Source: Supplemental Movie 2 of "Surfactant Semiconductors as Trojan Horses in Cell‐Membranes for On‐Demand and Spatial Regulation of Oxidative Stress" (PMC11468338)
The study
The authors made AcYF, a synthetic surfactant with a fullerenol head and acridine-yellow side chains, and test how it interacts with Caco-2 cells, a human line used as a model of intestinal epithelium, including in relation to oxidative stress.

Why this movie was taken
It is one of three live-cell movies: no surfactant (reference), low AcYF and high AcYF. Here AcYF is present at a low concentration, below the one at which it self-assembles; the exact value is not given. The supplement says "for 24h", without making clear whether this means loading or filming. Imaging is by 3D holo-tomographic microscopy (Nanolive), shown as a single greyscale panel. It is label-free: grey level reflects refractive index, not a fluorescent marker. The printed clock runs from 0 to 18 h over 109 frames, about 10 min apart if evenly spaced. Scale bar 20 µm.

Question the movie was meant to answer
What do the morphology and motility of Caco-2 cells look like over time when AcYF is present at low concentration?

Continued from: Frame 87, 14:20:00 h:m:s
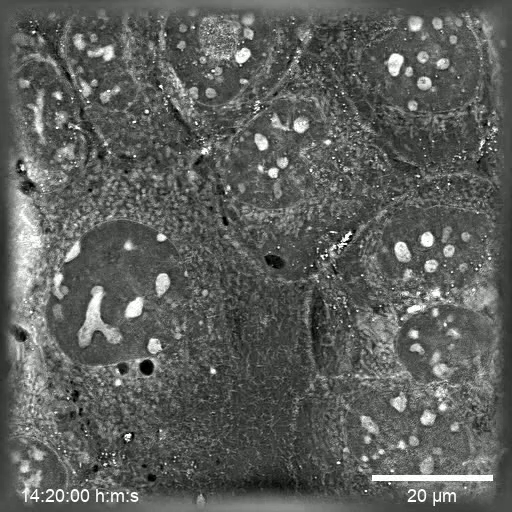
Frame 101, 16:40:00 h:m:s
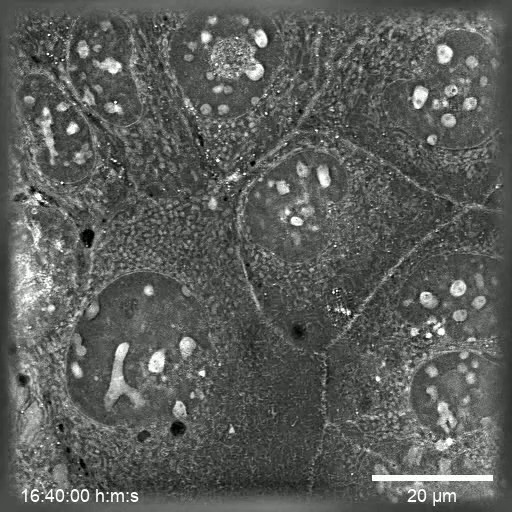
The cells are maturing the borders around the dome cell into a continuous junctional network. The slit on the upper-left cell's right border lengthens slightly by 14:40, narrows while that border bows toward the upper-left cell, and by 16:20 is a nearly straight seam. The dome's other edges sharpen into thin lines meeting at three-way junctions, which suggests junctional actin under balanced tension. The dome's droplet cluster shrinks and leaves the border, while its hollow loses contrast, perhaps by filling or leaving the imaged plane.

At the left edge, the contracted cell broadens into granular cytoplasm, supporting spreading, and one gap beside it rounds up and persists.

The large upper-left nucleus descends about 10 µm, the dome and right-hand nuclei about 8 µm and the uppermost only 4–6 µm, so the sheet stretches or shears beyond any drift. As the top nucleus, probably that of the dome's sister, enters view, it carries a granular body about 7 µm wide, possibly invaginated cytoplasm or overlying organelles. The top-right nucleus looks notched, so lobed or overlapping nuclei are possible. Nucleoli persist, and no cell visibly divides or dies.

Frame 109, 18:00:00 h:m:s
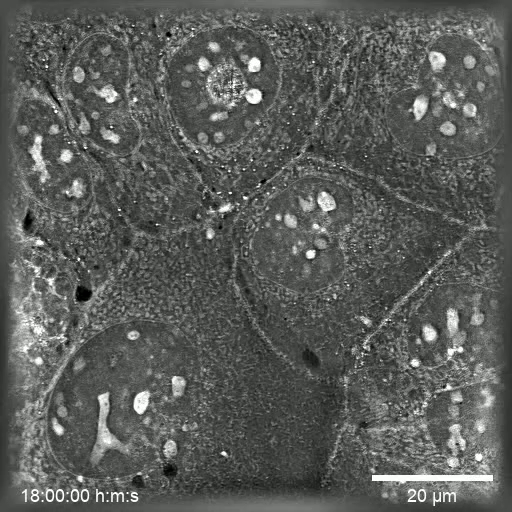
The sheet ends the movie continuous and under tension, with the large upper-left cell broadening. Its nucleus shifts about 3 µm left as it descends 7–8 µm, while the dome's lower tip, on its other side, moves about 3 µm right, so this is stretching rather than pure drift. Its left margin becomes a smooth, taut line against the dense neighbour, which now shows rounded compartments, probably vacuoles or membrane folds. The dome's right border straightens and thickens, probably through actomyosin tension. A curved seam emerges by 17:50 between the upper cells and the large cell, though small gaps persist at the left and lower right.

The dome's hollow elongates and remains distinct, so it had not filled. The top nucleus carries its granular body along, fitting invagination or closely overlying organelles; the top-right nucleus keeps its notch, favouring a lobed nucleus.

Over 18 h the cells stay motile, interphase nucleoli persist, and three cells probably divide, near 02:40, 07:10 and 09:50, with daughters that respread and rebuild nuclei. No death is seen. The cells in view therefore tolerate these conditions and keep proliferating, but any AcYF effect needs a matched reference.

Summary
These Caco-2 cells behave as a living, proliferating epithelial sheet: junctions join neighbours, actomyosin tension probably pulls weak contacts apart, and spreading reseals them. From 00:00 to about 11:20, gaps opened and closed within tens of minutes, most obviously in the right-hand cleft and along the central cell's left border (peeling by 03:10, partly re-zipped by 03:50). Three cells probably divided: the corner cell split near 02:40, a cell in the upper-right group near 07:10 and the top cell near 09:50. Each became very dense, parted into two dense bodies, and flattened within about half an hour; nuclei with many small nucleoli then appeared on both sides of the new border. Chromosomes were not clearly resolved. Cytoplasm also thinned locally, in the central cell and later in the upper-left cell, where mitochondria-like threads refilled it by 12:20. After that contacts matured: low-index area fell from about 2–3% of the field to below 0.6%, and by 18:00 nearly continuous, junction-like seams met at multicellular vertices. The field moved steadily at about 3 µm/h, carrying the large upper-left nucleus about 54 µm between 03:10 and 18:00. Unequal nuclear displacements show that drift alone cannot explain this. No death was seen.

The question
At low AcYF, the cells in view stay spread, attached and epithelial, keep changing shape, and divide. Motility is collective: cells keep neighbours, reshape contacts and shift together, with local differences. Knobs and gaps occur but reverse, and the strongest rounding is explained by division. Frames at 02:40, 07:10 and 09:50 show the splits; 00:00, 03:10 and 06:30 show gapped borders; 18:00 shows nearly continuous seams. The movie answers the descriptive question well for one small field. After removing shared displacement, local movement over 10 min steps is about 3.3 µm/h, against 3.0 in the reference and 3.3 at high AcYF. An edge cell in the reference probably divides too, and a clear mitosis occurs at high AcYF. This agrees with the authors' statement that morphology and motility are unaffected. It remains one field per condition, the reference lasts only 3 h 20 min, and the shared displacement cannot be split into migration and stage drift. Nothing here shows whether AcYF enters cells or alters oxidative stress; that needs replicates and specific probes.

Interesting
1. Nucleoli in the central cell and its left neighbour become rounder and more compact between 00:00 and 06:30, mostly by 03:10 (mean solidity 0.70 to 0.94 and 0.75 to 0.91), some with pale centres. This could be interphase coalescence, post-mitotic maturation or reduced ribosomal transcription. I am fairly sure of the change, not the cause; the upper-left nucleus keeps branched nucleoli. Test with EU labelling and fibrillarin/UBF imaging, with and without AcYF.

2. Organelles leave and re-enter thin zones of the central (03:10–07:50) and upper-left (09:20–12:20) cells. Stretch-driven thinning or cytoskeletal exclusion could explain this. Confidence in the redistribution is moderate to high, in the mechanism low. Test with mitochondrial and actin labels, axial reconstruction and mild myosin inhibition.

3. Probable daughters have irregular nuclei: after the 09:50 division the dome's nucleus curves around granular cytoplasm and its probable sister carries a granular body about 7 µm wide to 18:00; after the 07:10 division one daughter shows two adjoining profiles and the other probably becomes the notched top-right nucleus. The envelope may re-form around pockets of cytoplasm as cells leave mitosis; tumour-cell irregularity or overlying organelles remain possible. Confidence is low to moderate. Test with lamin, DNA and mitochondrial labels in confocal time-lapse, in treated and untreated cells.

